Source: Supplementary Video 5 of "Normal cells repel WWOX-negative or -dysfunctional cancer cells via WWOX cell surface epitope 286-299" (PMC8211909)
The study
The authors compare cells that express functional WWOX, a tumour suppressor protein, with cells whose WWOX is missing or dysfunctional. They examine how the two groups migrate when they meet and how each responds to stress such as UV light.

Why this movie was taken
It is part of the comparison of stress responses. The cells are L929R, a TNF-resistant line of mouse L929 fibroblasts that the authors place in the WWOX-deficient or dysfunctional group. They were exposed to UV (960 mJoule/cm2), then to cold shock at 4 °C for 5 min (intended to strengthen the UV effect), and filmed at room temperature. Single panel, greyscale image with faint colour. The general method for this assay adds Fluo-8 (green, calcium), propidium iodide (enters cells with leaky membranes) and DAPI (nuclear stain); the video legend does not say which dyes are displayed here. One picture per 10 min; the printed clock runs from about 0 to 10 h. Scale bar 50 µm.

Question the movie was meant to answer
How do the shape, surface and nuclei of these cells change, if at all, over the hours after UV and cold shock, and when?

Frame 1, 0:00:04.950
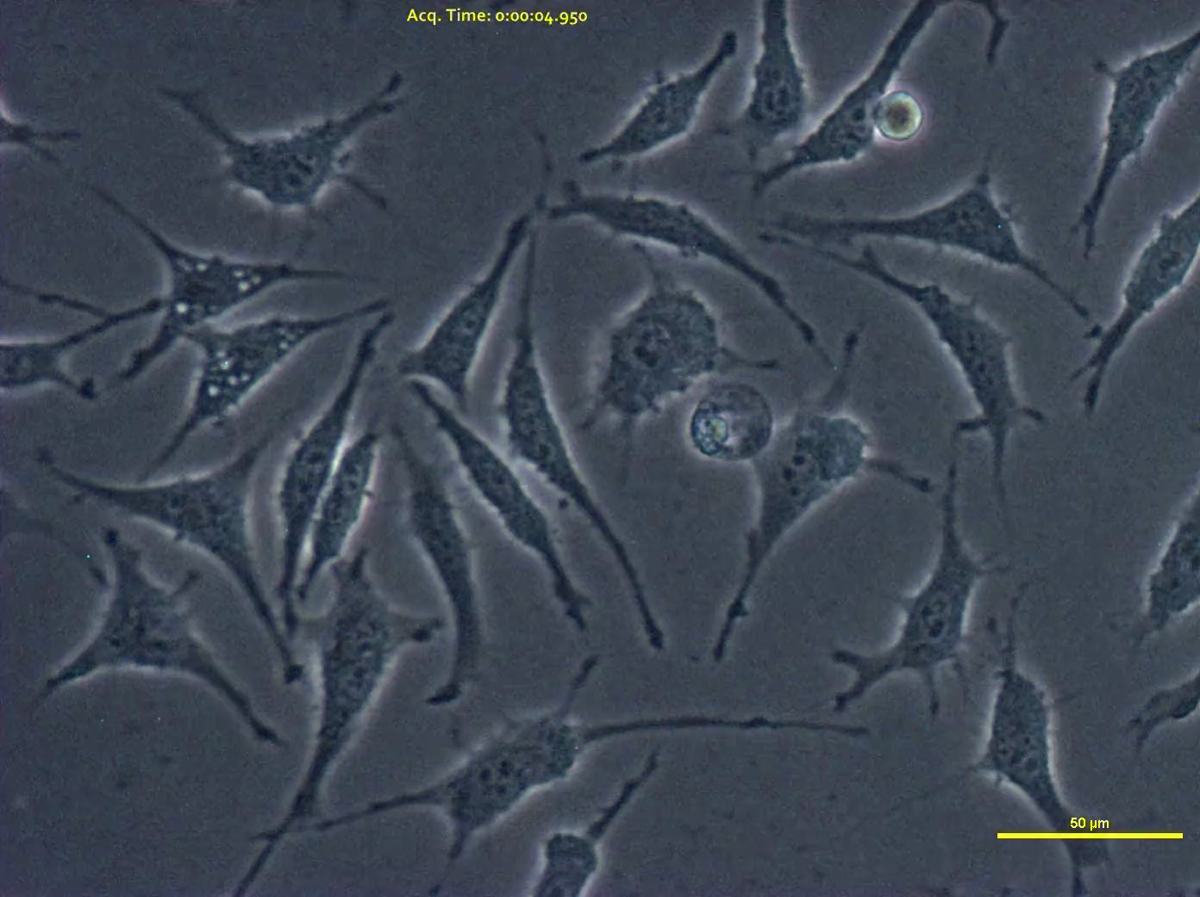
These are L929R mouse fibroblasts, which live attached to the dish. Actin and microtubules hold out their long processes, adhesions anchor the tips, and the plasma membrane keeps ion and water balance. UV mainly damages DNA, and at a high dose also proteins and membranes. In other cells, strong UV can trigger apoptosis, with shrinkage, blebbing and nuclear condensation, or a lytic death in which the membrane fails and the cell swells. Brief cold can also disassemble microtubules and slow ion pumps. The experiment asks which course these WWOX-deficient or dysfunctional cells take, and when.

At the start of the record, just after both insults, nearly all cells still hold their architecture: they are flat, spindle-shaped or multipolar, with processes tens of micrometres long, so adhesion and cytoskeletal support have not collapsed. Where nuclei can be made out, they look oval with dark nucleoli and no obvious condensation, and no clear surface blebs are present. Two neighbouring cells carry bright vesicles, probably lipid droplets or vacuoles, whose origin one frame cannot settle. Two round bodies among the spread cells, one small and refractile, the other larger with clumped contents, are probably cells already dying or dead. The contrast is essentially phase, with no clear dye signal, so membrane leakage cannot be judged from propidium iodide here.

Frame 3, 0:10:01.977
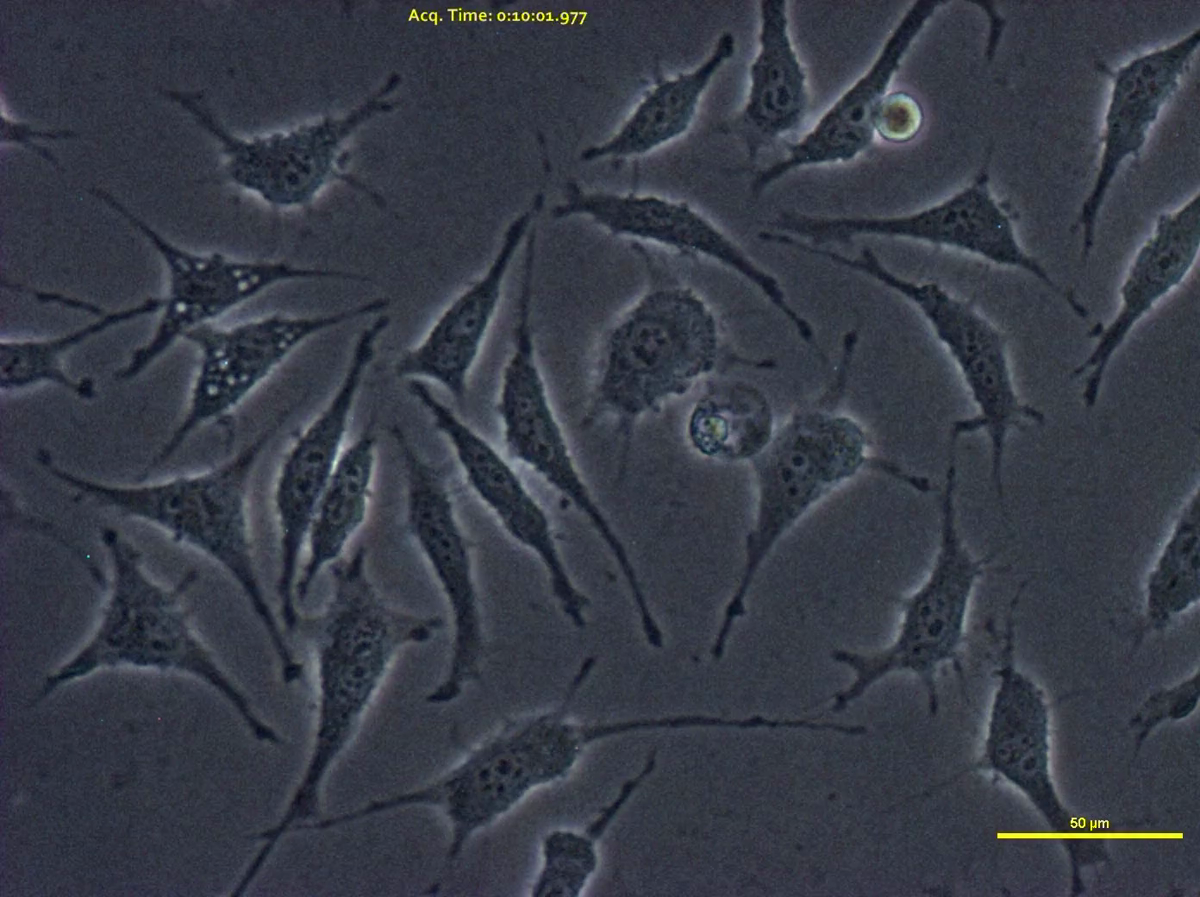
The fibroblasts hold their form through the first ten minutes: almost every process keeps its length and its tip stays anchored, so adhesions and the cytoskeleton still carry the load. No cell has rounded up, and the two round, probably dying or dead bodies persist with no new ones beside them. Nucleoli stand out more sharply in several cells, but a slight focus change could explain that, and the nuclei have not clearly shrunk or condensed.

The bright vesicles in the two neighbouring cells keep nearly the same number, size and arrangement, so they are not a rapidly growing response so far. The lower of these cells now has a small, faint curved protrusion along its lower edge, either a thin ruffle or an early bleb.

This near-stillness probably reflects slow actin turnover and motor activity at room temperature after cold, perhaps with UV injury adding to it. It argues against immediate membrane rupture, but a delayed death programme could already be under way unseen.

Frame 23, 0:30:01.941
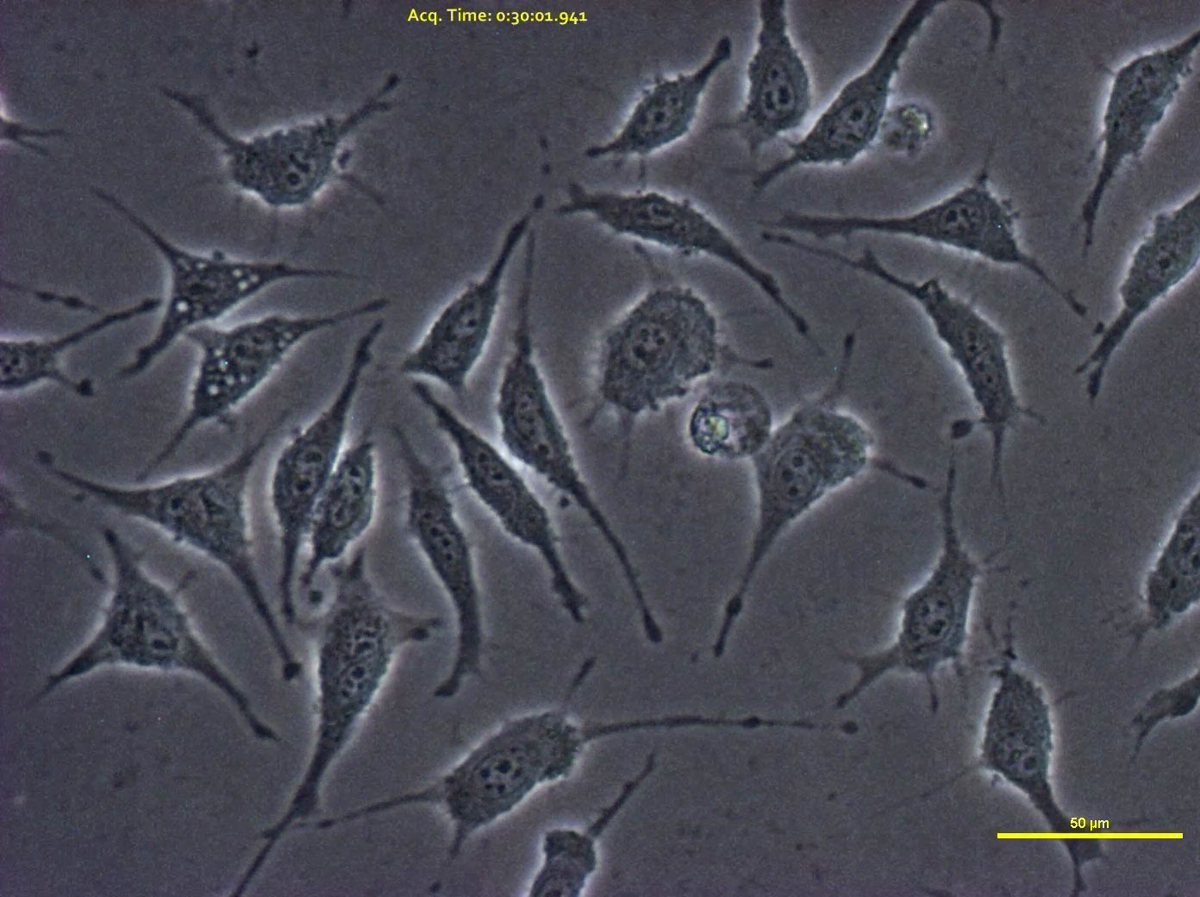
The small refractile round cell, which the earlier notes read as dying or dead, breaks down between 10 and 20 minutes. Its smooth, bright sphere becomes a less refractile, granular clump and then stays much the same to 30 minutes. A compact rounded cell that abruptly loses refractility has probably lost its membrane barrier and leaked its contents, although fragmentation into apoptotic bodies could look similar. Because it was already round at the start, this is the end of an earlier death, not evidence of how the spread cells respond.

The spread fibroblasts remain attached, with oval nuclei and visible nucleoli, so no general apoptotic shrinkage or lytic swelling has begun. A few thin processes now end in small rounded knobs, most clearly the long process of the lower multipolar cell and a short process on a spindle cell. Local adhesion loss or cytoskeletal weakening probably lets the cytoplasm gather there, but local swelling is also possible. The bright vesicles persist without expanding.

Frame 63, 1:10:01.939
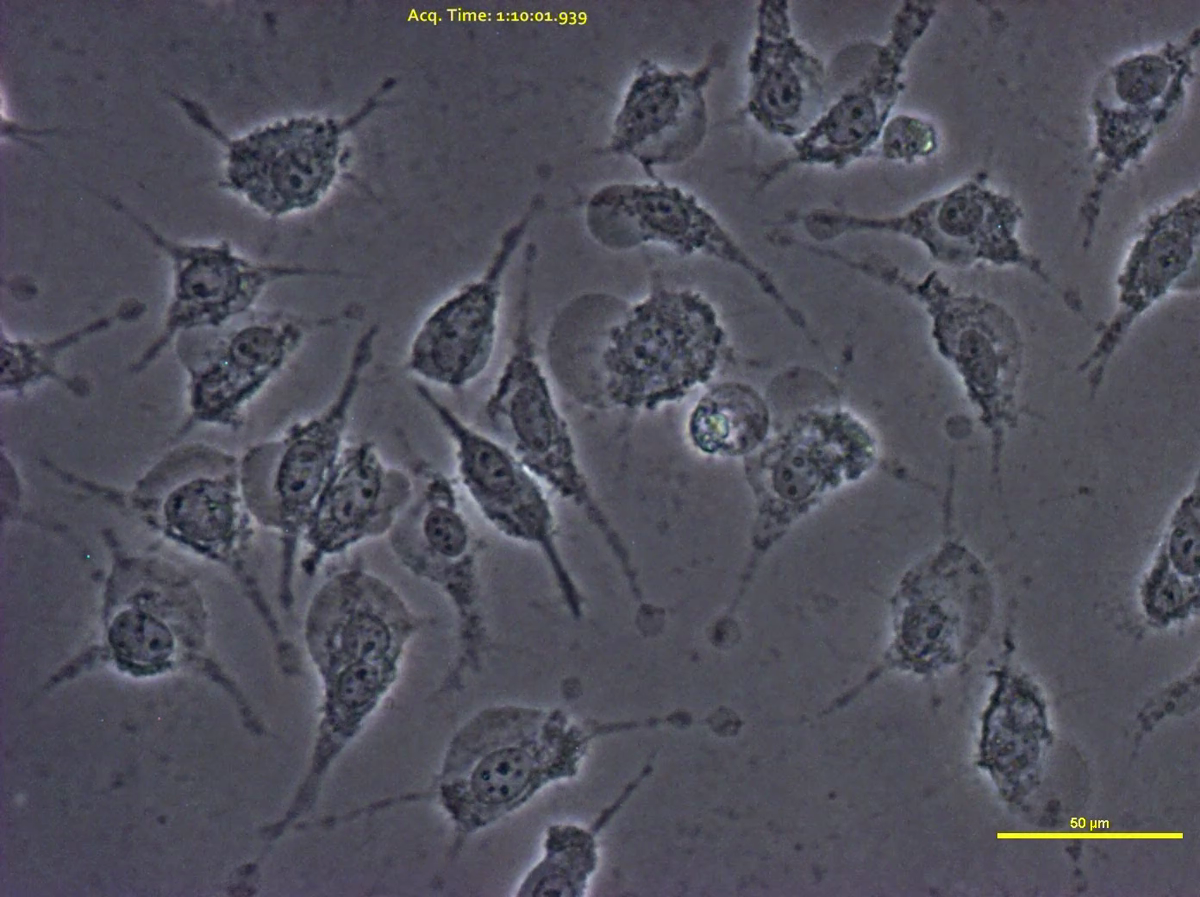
The fibroblasts have entered a delayed swelling and blebbing response, starting in their processes and then reaching most cell bodies. By 40 minutes several tip knobs have rounded into dark spheres about 6 µm wide, still dense with cytoplasm; over the next half hour the clearest ones widen to about 8 µm and turn pale. Cytoplasm therefore probably gathers at the tips first and is then diluted by water or lost. At 50 minutes the broad cell beside the persistent round body pushes out a smooth bulge; by 60 to 70 minutes most cells carry one, usually single and low in organelles, while granular cytoplasm draws in around the nucleus.

Probably the membrane peels from a weakened actin cortex and fluid fills the gap as ion and water balance fails. Apoptotic blebs are typically small and numerous and cycle within minutes; these persist and enlarge from one picture to the next, favouring a lytic course, although cycling faster than the ten-minute interval would be missed. Nuclei stay whole with visible nucleoli; one spindle cell's nucleus becomes rounder, smaller and darker, but none fragments. The bright vesicles have mostly disappeared from their two cells. A few cells, including a central spindle cell, still lack a large bleb, so timing varies. Membrane rupture is not yet evident.

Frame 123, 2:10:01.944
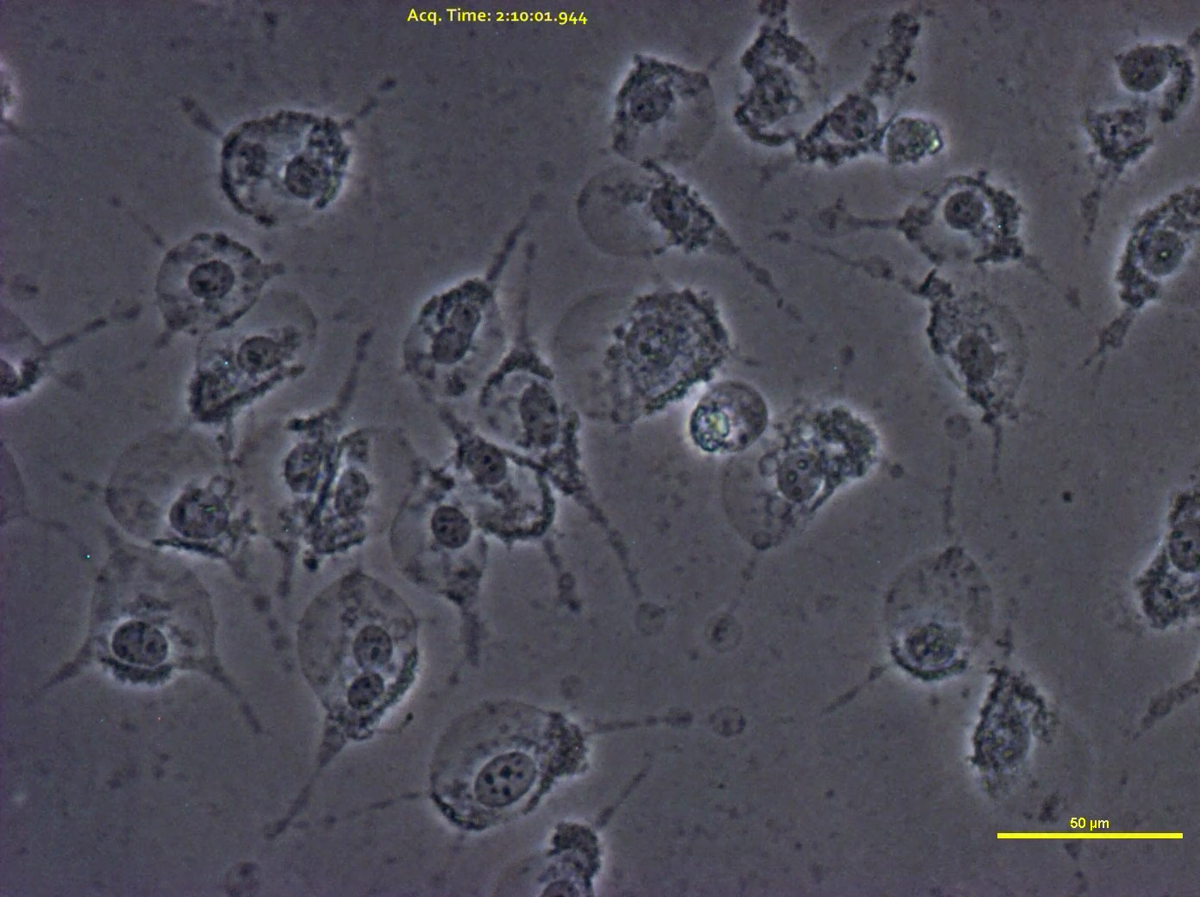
The swelling now takes in the late cells, so nearly the whole population follows one course with staggered onset. By 80 minutes the dark multipolar cell at the upper left has cleared inside, exposing its nucleus, and its smaller neighbour is becoming a disc as its processes thin. The central spindle cell, which had no large bleb, shortens and balloons from 80 to 100 minutes; the spindle cell beside it clears from about 100 minutes.

Most large blebs persist and broaden into a single pale envelope, with granular cytoplasm pushed into dark rims and clumps. One does not: in the cell right of the round body, the upper bulge present at 70 minutes is gone at 80, when a new envelope already lies on the opposite side and small vacuoles line its nucleus. That bulge may have burst, or its fluid may have moved through the cell. Several envelopes fade toward the contrast of the medium, probably because water dilutes their contents; protein leaking through a permeable membrane would look similar.

Nuclei remain whole with visible nucleoli, but they are shrinking as well as becoming easier to see: several with clear outlines lose about a tenth of their area between 1:50 and 2:10 alone. This is condensation without fragmentation, so the course still looks more lytic than classically apoptotic, though rupture remains unproven.

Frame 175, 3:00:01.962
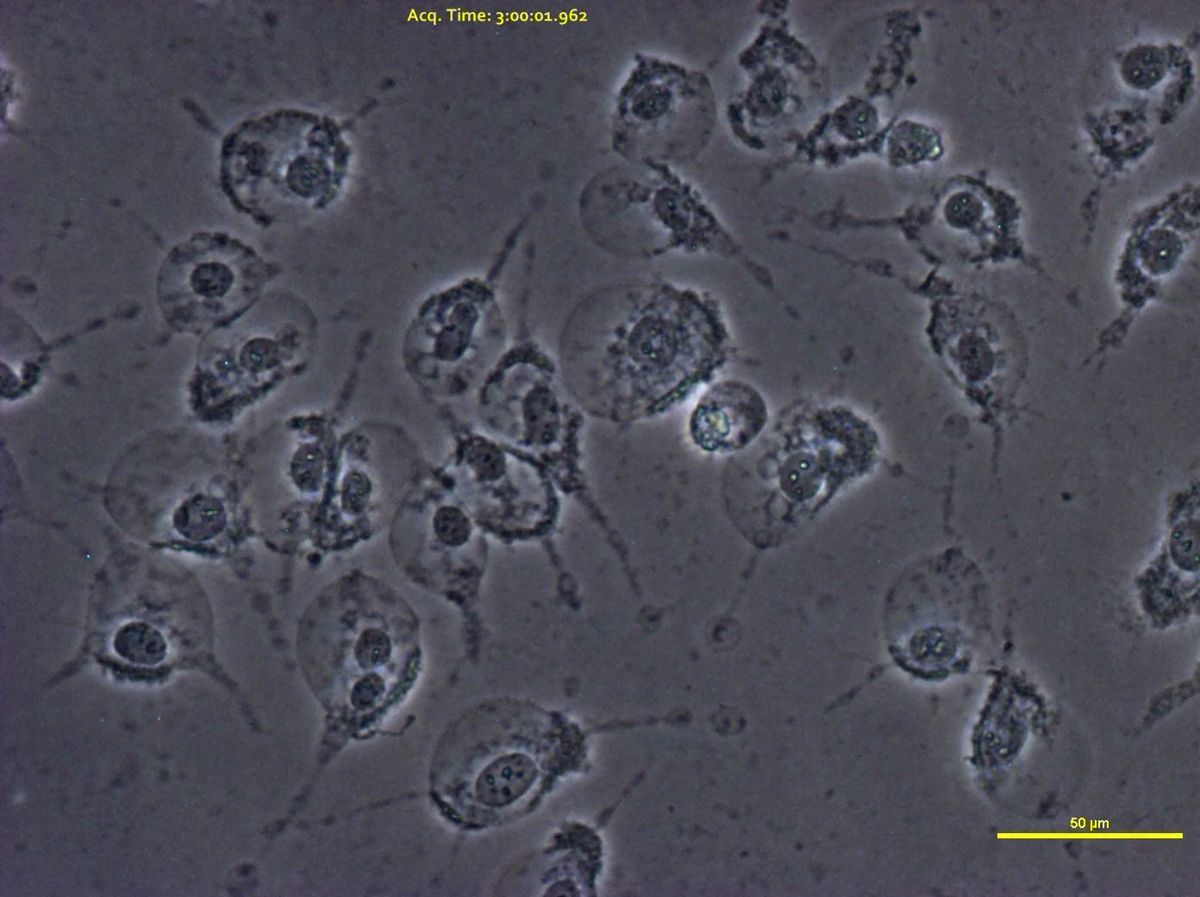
The swelling has largely reached a plateau: most cells keep nearly the same envelope size and position for 50 minutes. Ion and water gradients have probably run down, removing the drive for further expansion, either through pump failure or because the membrane now leaks. The blebs' failure to retract suggests that actomyosin can no longer rebuild a contractile cortex, perhaps for lack of ATP. The intact outlines do not prove that the membranes are sealed.

A few cells are still clearing inside. The broad cell beside the round body changes most: its granular cytoplasm loosens, its nucleus shows more clearly and its pale envelope gains a sharper outline.

The nuclei do not share the plateau. They stay whole but keep shrinking, by about a tenth of their area in these 50 minutes. Several nucleoli also change: in the cell right of the round body, two that were dark at 2:10 are bright points by 3:00, while those of the lower multipolar cell remain mostly dark. Such uneven change argues against a uniform focus shift and probably reflects nucleoli and chromatin becoming more compact, although cells lying at different heights could contribute. Anchored process remnants persist, so adhesion outlasts the loss of cell shape.

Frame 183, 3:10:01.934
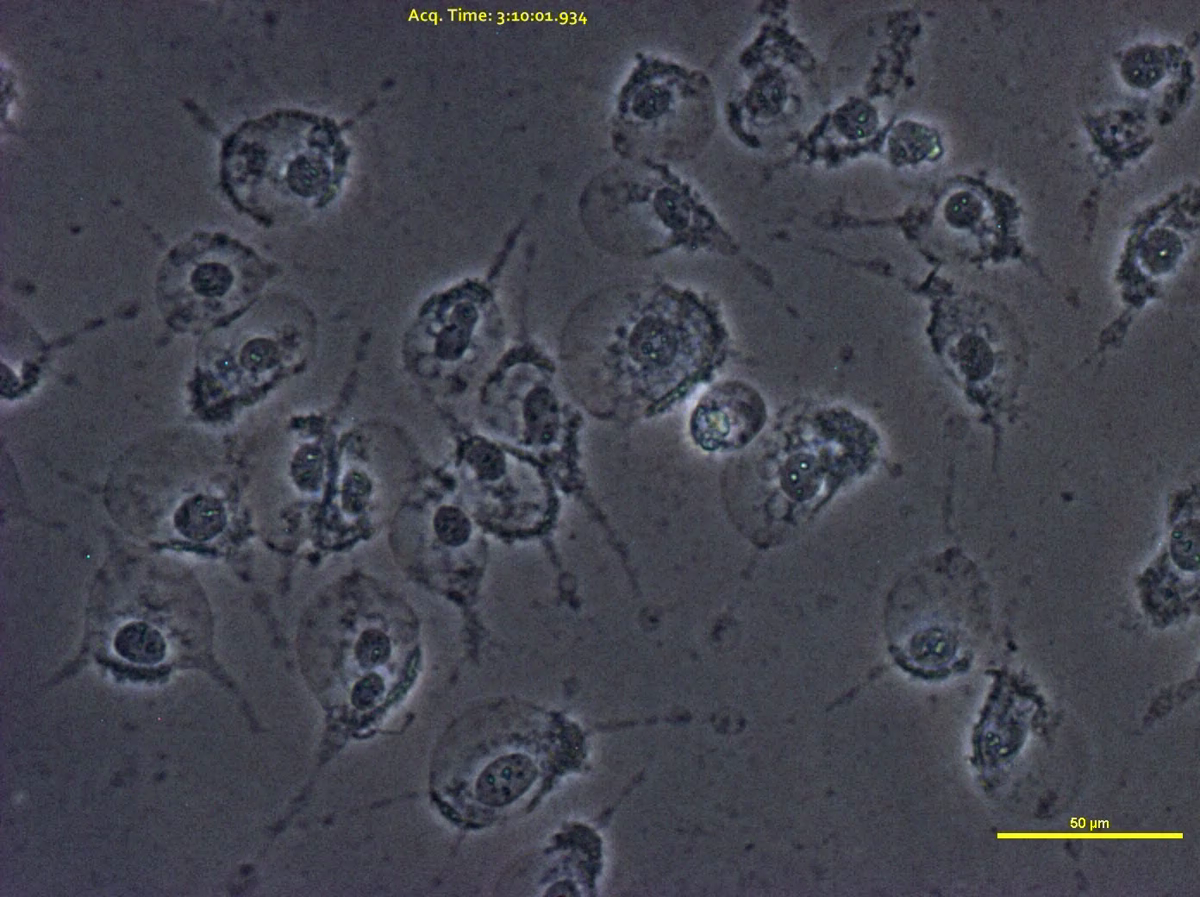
The swollen fibroblasts remain at their plateau: over these ten minutes no cell body clearly expands, retracts its bleb or rounds up, and nuclei keep their outlines, nucleoli and bright specks. This fits cells that have run down their ion gradients and lost the energy or cortex needed to recover, rather than cells actively remodelling.

The process tips hold as well. The pale sphere below the cell to the right of the round body keeps its round outline, about 9 to 10 µm across, with a dark clump of cytoplasm inside. The sphere on the neighbouring spindle cell's process has been getting smaller since about two hours and is now darker and more compact. Gradual shrinkage suggests slow loss of water or contents rather than bursting. The picture is dimmer and grainier than ten minutes earlier, so the fainter look of several thin envelopes does not establish leakage.

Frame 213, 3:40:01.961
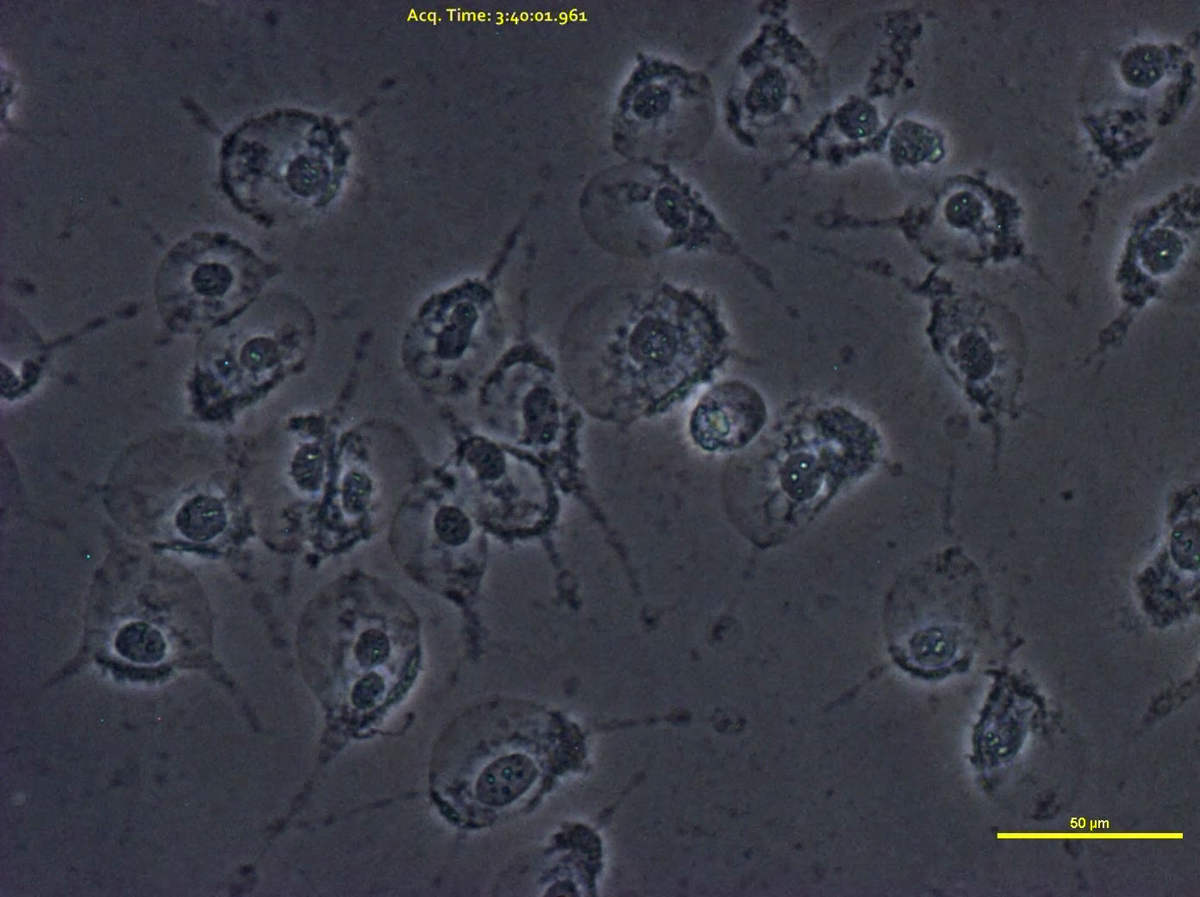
The swollen fibroblasts stay arrested for another 30 minutes: envelopes, granular rims and anchored process remnants keep their positions, and no cell retracts its bleb, rounds up or visibly collapses. The cells probably lack the energy and working cortex to recover. A stable volume also means that little net water is moving, as expected once ion gradients have dissipated, whether or not the membrane is sealed.

Some small compartments still lose volume. The tip sphere on the central spindle cell's process, roughly 7 µm wide at three hours, is now about 6 µm and holds a dense remnant, whereas the larger one below the cell right of the round body keeps its width. Their membranes or contents therefore probably differ from one process to the next.

Nuclei remain whole but continue to condense slowly, having lost about 6% of their area since three hours. Their bright specks hold the same places and become plainer, notably the pair in the cell right of the round body, so they are probably stable nucleolar or chromatin structures.

